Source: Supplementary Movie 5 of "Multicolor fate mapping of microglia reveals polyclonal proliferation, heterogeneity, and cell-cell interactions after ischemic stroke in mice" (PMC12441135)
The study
The authors block the middle cerebral artery of female mice for 30 min, then restore flow, and follow microglia in the damaged striatum over weeks. In these Microfetti mice (Cx3cr1creER/+ R26RConfetti/+), tamoxifen given 6 weeks before stroke makes microglia randomly express one of four fluorescent proteins, which their progeny inherit. Cells of different colours therefore come from different labelled ancestors.

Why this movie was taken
It is one of several live recordings of neighbouring microglia of different colours, in acute brain slices (250 µm thick) cut 8 weeks after stroke. Two cytoplasmic reporters were imaged by spinning-disk confocal: YFP and RFP, most likely shown in green and magenta as in the paper's related figure. Stacks (0.9 µm z-steps) were taken every 1 min for 10-15 min. The film opens with a title card and has numbered parts; part 4 is a single z-plane over time, with a clock and a 3 µm scale bar. The content of the earlier parts is not stated.

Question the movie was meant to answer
How are neighbouring microglia of different colours arranged, and what do they do relative to each other over these minutes?

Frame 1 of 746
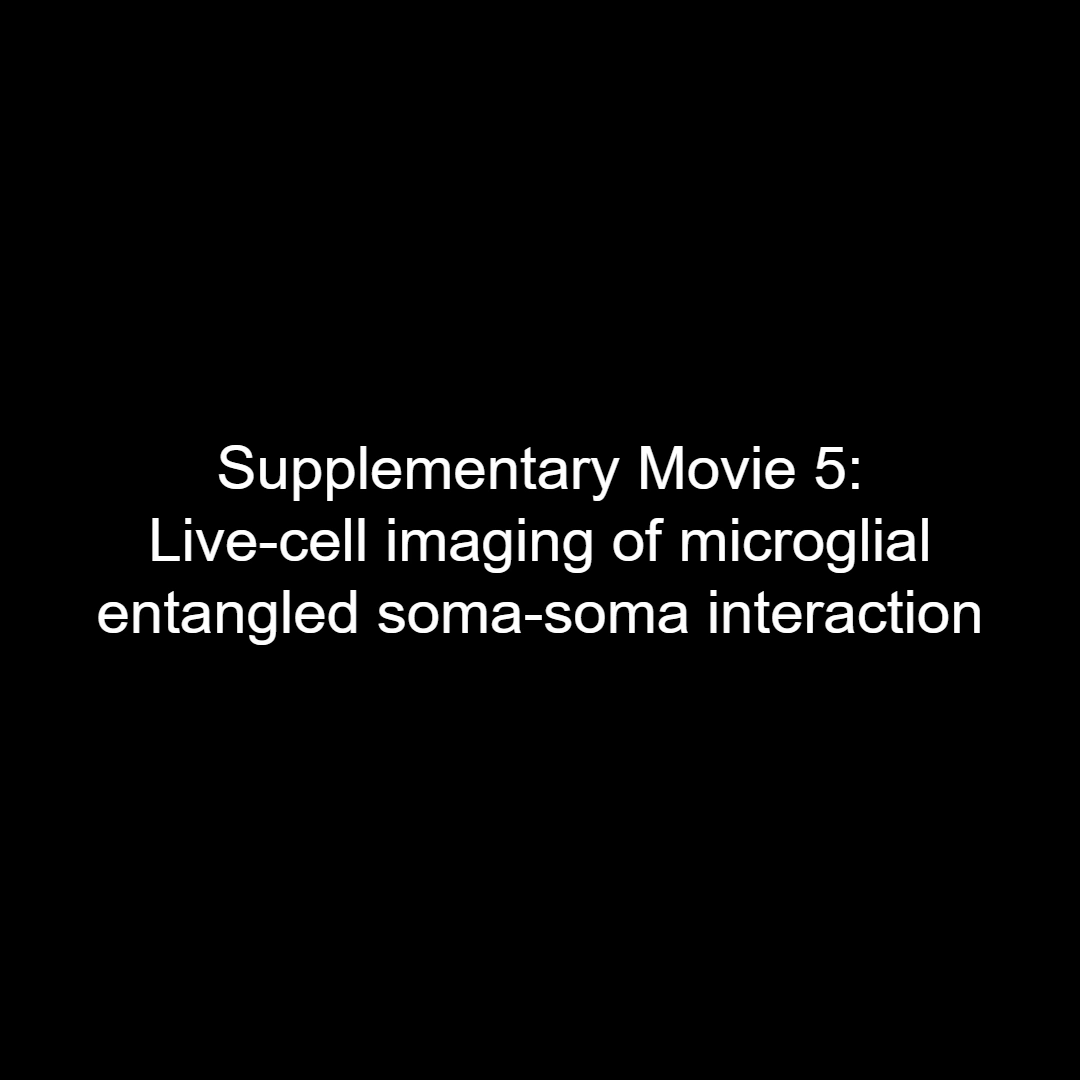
Microglia are the brain's resident macrophages. In healthy striatum each one holds its own territory: the soma stays nearly still while actin-driven processes extend and retract over minutes, and neighbours' processes generally avoid each other, so cell bodies stay spaced apart. Stroke is known to upset this tiling, because microglia proliferate, migrate toward the lesion and crowd there, and clones expand from surviving cells. Here Cre recombination before the stroke gave each microglia a heritable YFP or RFP label (among four), so a YFP cell touching an RFP cell cannot be a recent sister that failed to separate after division; the two descend from different labelled ancestors and must have come together, or stayed together, as distinct lineages. Because both reporters fill the cytoplasm, they outline somata and processes and could also show whether material passes between cells.

The experiment asks whether such neighbours, eight weeks after stroke, merely lie side by side or actively wrap, probe or pull on each other over 10-15 minutes. No tissue is visible yet: the frame is a title card, which names an "entangled soma-soma interaction". That is the authors' description, so close contact between cell bodies is what to look for, along with whether it persists, shifts or breaks.

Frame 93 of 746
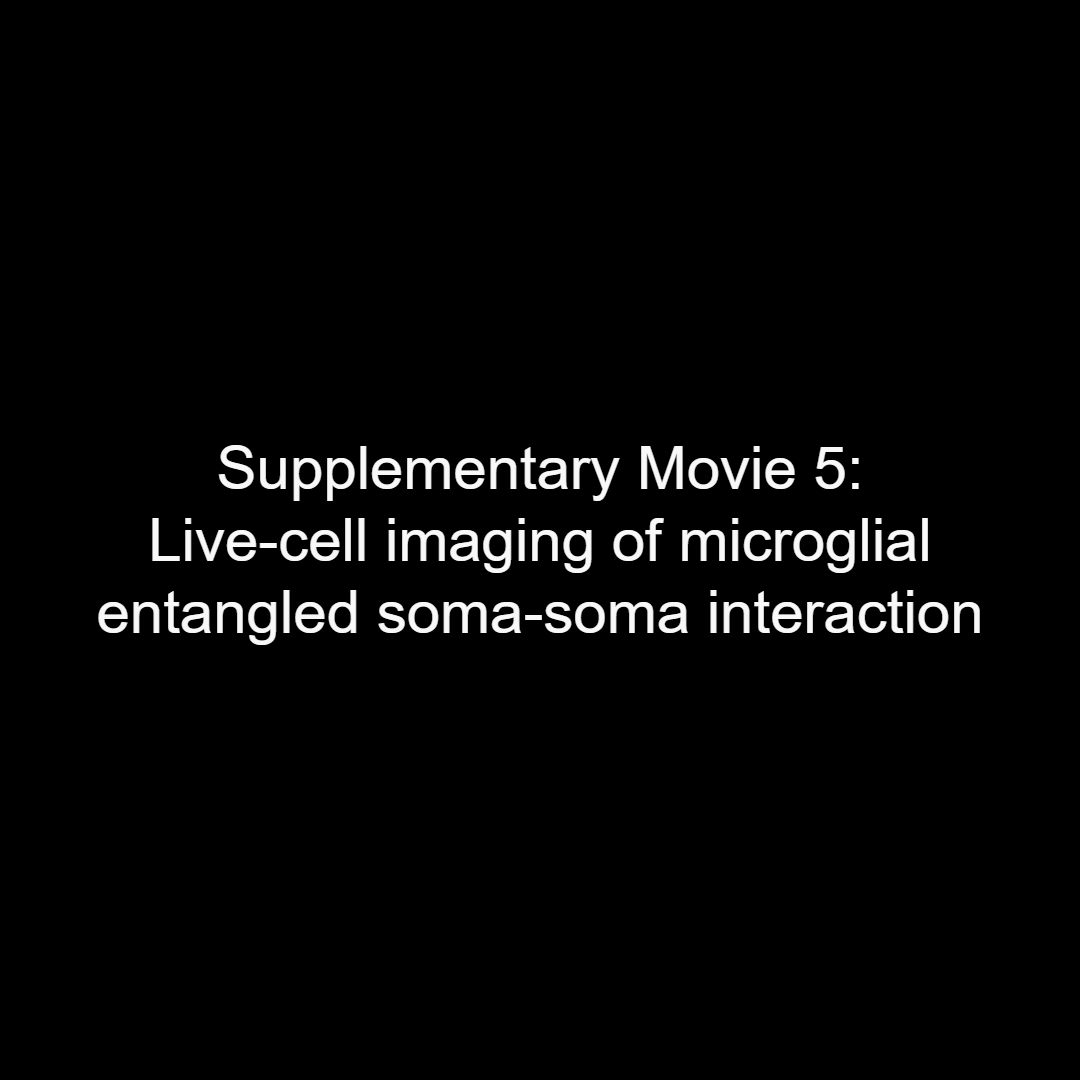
No microglia have been shown yet: the title card is still up, so this interval says nothing about how the YFP and RFP cells are arranged or whether they move, and no biological time has passed. The questions from the first note stay open.

When the tissue appears, two readings of "entangled" will need separating. Two microglia may only overlap in depth, one soma lying above the other, and a projection would make them look joined. Alternatively, one cell may truly wrap or indent its neighbour, in which case the YFP and RFP outlines should interlock within single optical planes and stay fitted together as either cell changes shape. The single-plane part of the film should be the most useful for this, although with 0.9 µm z-steps, thin membrane folds and the gap between the two plasma membranes will probably remain unresolved.

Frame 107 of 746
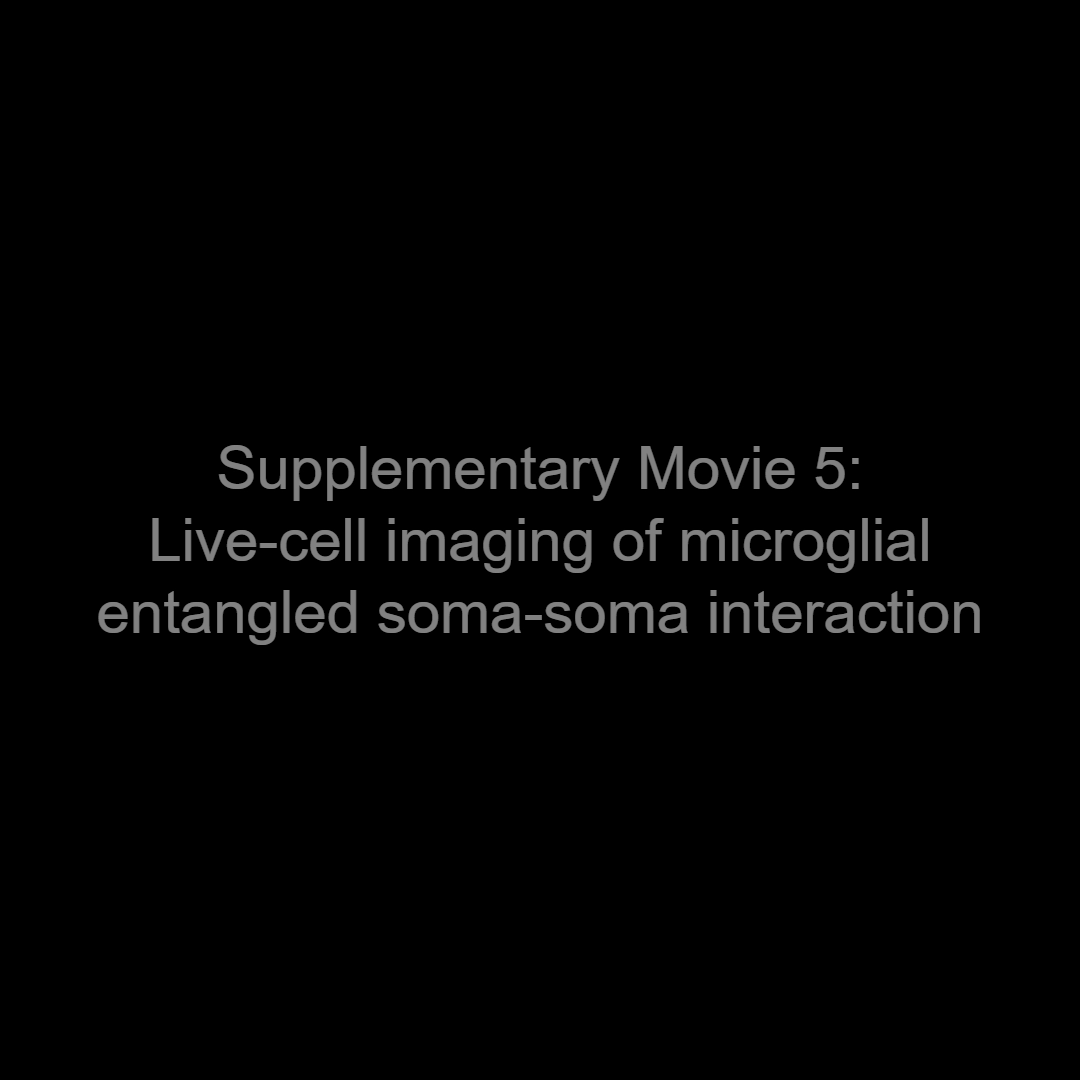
The microglia are still out of view: the title card is only fading, so no biological time has passed and nothing can yet be said about contact or movement between the YFP and RFP cells.

One feature of the genetics will help when they appear. These mice carry a single Confetti allele, so each recombined microglia should express only one reporter. YFP and RFP signal in the same place would therefore most simply mean two cells overlapping below the optical resolution. Cytoplasm taken up from a neighbour, or cell fusion, would be alternatives, but either would need signal mixed inside one cell outline in a single plane, not just along a shared border. The six weeks between tamoxifen and stroke also matter, because short-lived labelled blood monocytes should mostly have been replaced by then, which makes labelled cells in the lesion more likely to descend from resident microglia.

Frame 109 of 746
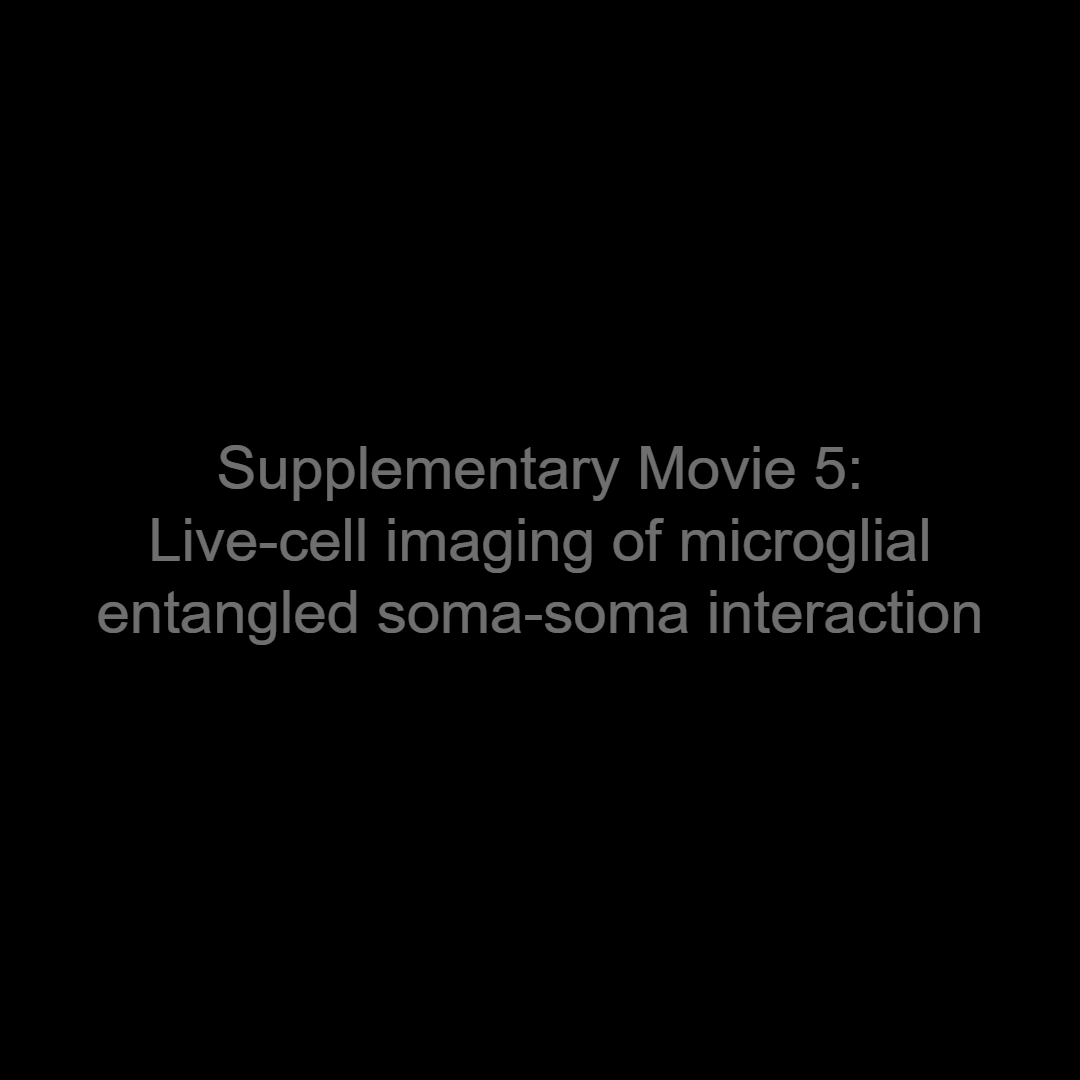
The microglia have still not appeared: the title card is only fading further, so no biological time has passed and the interval neither supports nor weakens any reading of how the YFP and RFP cells touch.

One caution is worth setting before they do. Cutting a slice severs cells and releases ATP, and in other acute-slice work microglia respond through P2Y12 receptors by extending processes toward the damage within minutes, and over hours they can retract processes and become more motile. Movement seen here could therefore partly reflect slicing as well as the old stroke. A close fit between two somata that is already present at the first time point and holds throughout would probably be less easily explained by such a response than brief probing by processes, although contact made between slicing and imaging could not be excluded from the film alone.

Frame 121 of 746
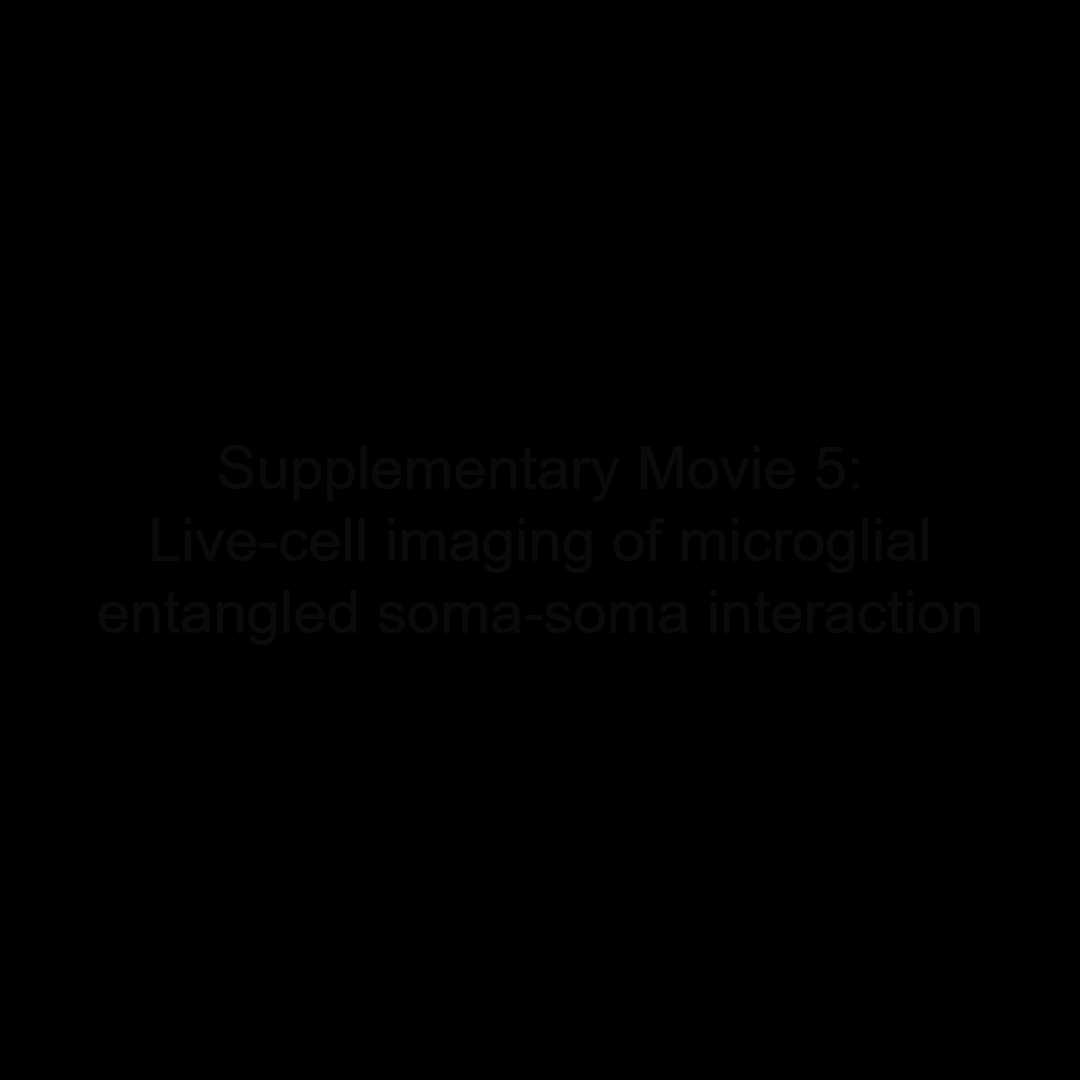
The microglia are still not in view. The title card has almost faded to black, so no biological time has passed and the arrangement of the YFP and RFP cells remains unknown.

One limit of the labelling will matter once they appear. Only the two cytoplasmic reporters were imaged, so microglia carrying the other Confetti proteins (nuclear GFP and membrane CFP), or none, may be present but go unseen or show only partly. Dark space beside a YFP or RFP soma therefore need not be free of microglia, and a pair that looks isolated could belong to a larger cluster. Likewise, two touching cells with the same reporter could be sisters or could have recombined independently, so only contacts between different reporters identify separate labelled ancestors.

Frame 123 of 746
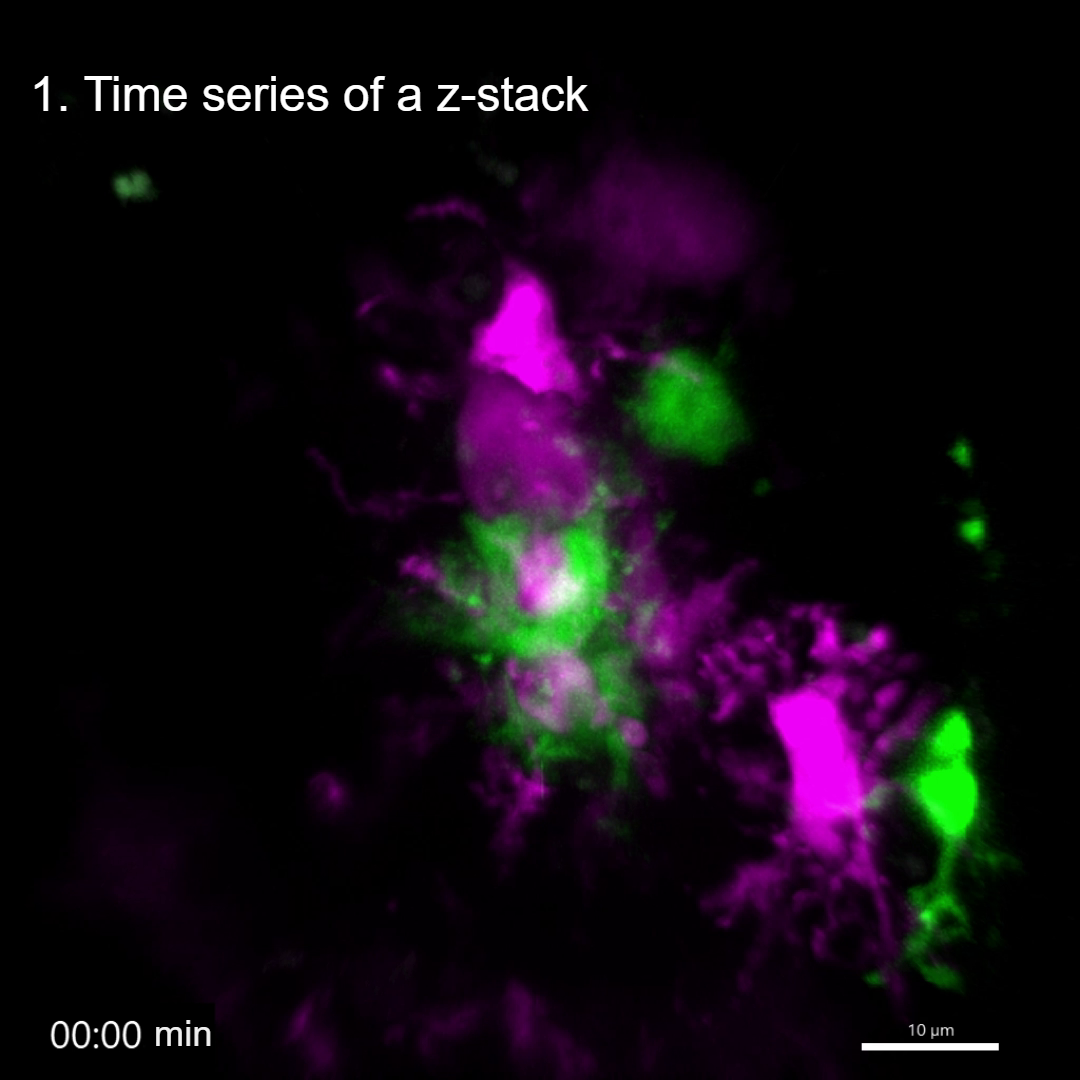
At eight weeks after stroke, these microglia have lost their normal spacing. In this projection, several YFP and RFP somata lie within about 6-13 µm of a neighbour, whereas in healthy brain neighbours usually sit several tens of µm apart. Since YFP and RFP cells come from different labelled ancestors, this crowd is not a single clone.

The closest candidate for entanglement is the central YFP cell: its cytoplasm forms a horseshoe around an RFP-positive body about 4-5 µm across, thinnest on the side facing the dim RFP cell, and a second RFP-containing body is partly framed by YFP just beside it. The YFP cell may be wrapping part of an RFP neighbour, or may have engulfed RFP material. Because this view collapses a z-stack, the mixed signal could also be overlap in depth.

Elsewhere contact is looser: an elongated RFP soma with short, bushy processes, a reactive-looking shape, lies about 10 µm from a compact YFP cell, centre to centre. Even here the gap is not empty, because a short YFP process reaches the RFP soma and a faint RFP arm arches back toward the YFP cell. This is time zero, so motion cannot yet be judged.

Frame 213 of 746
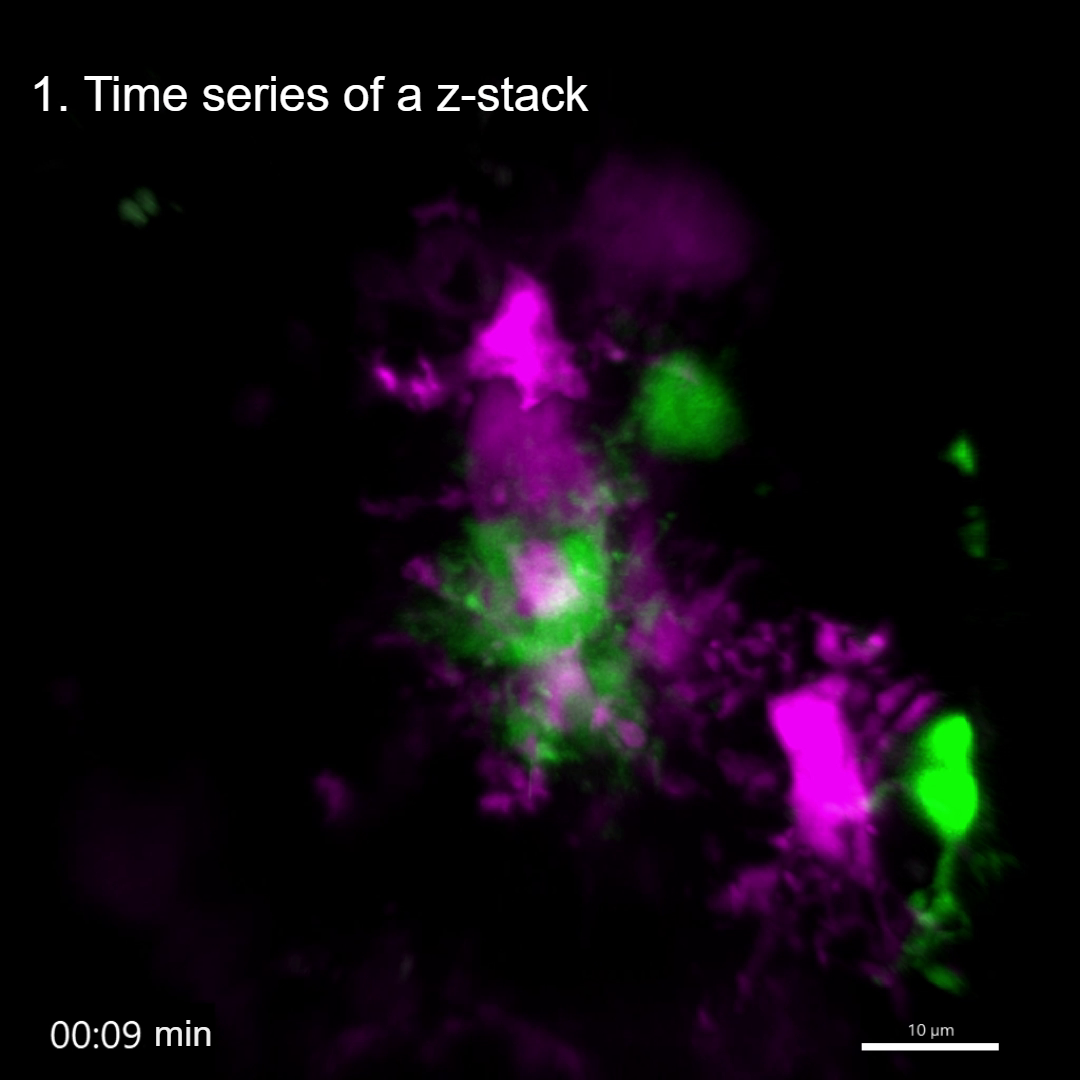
The YFP cell keeps its hold on the RFP-positive body for all nine minutes. The horseshoe of YFP cytoplasm stays in place, still open toward the dim RFP cell, and the body inside keeps about the same size, becoming only slightly more angular. That persistence argues against brief process probing and fits a stable wrap or an engulfed piece of neighbour, though overlap in depth is not excluded.

The second RFP-containing body, just below, is more plastic. From about 3 min it raises a narrow RFP column toward the first body; the column bridges the two at 6-7 min and has thinned again by 9 min. One RFP cell is probably probing another through actin-driven extension, unless the strands only cross at different depths. A short RFP process at the first body's shoulder also shortens after the first minute and lengthens again at 7 min, which suits a living cell better than debris.

Nearby, the brightest RFP soma pushes a small point, about 2 µm long, over the dimmer RFP body beneath it. Fine processes remodel throughout, yet the somata barely move, so the crowding is stable on this timescale while cell surfaces remain active.

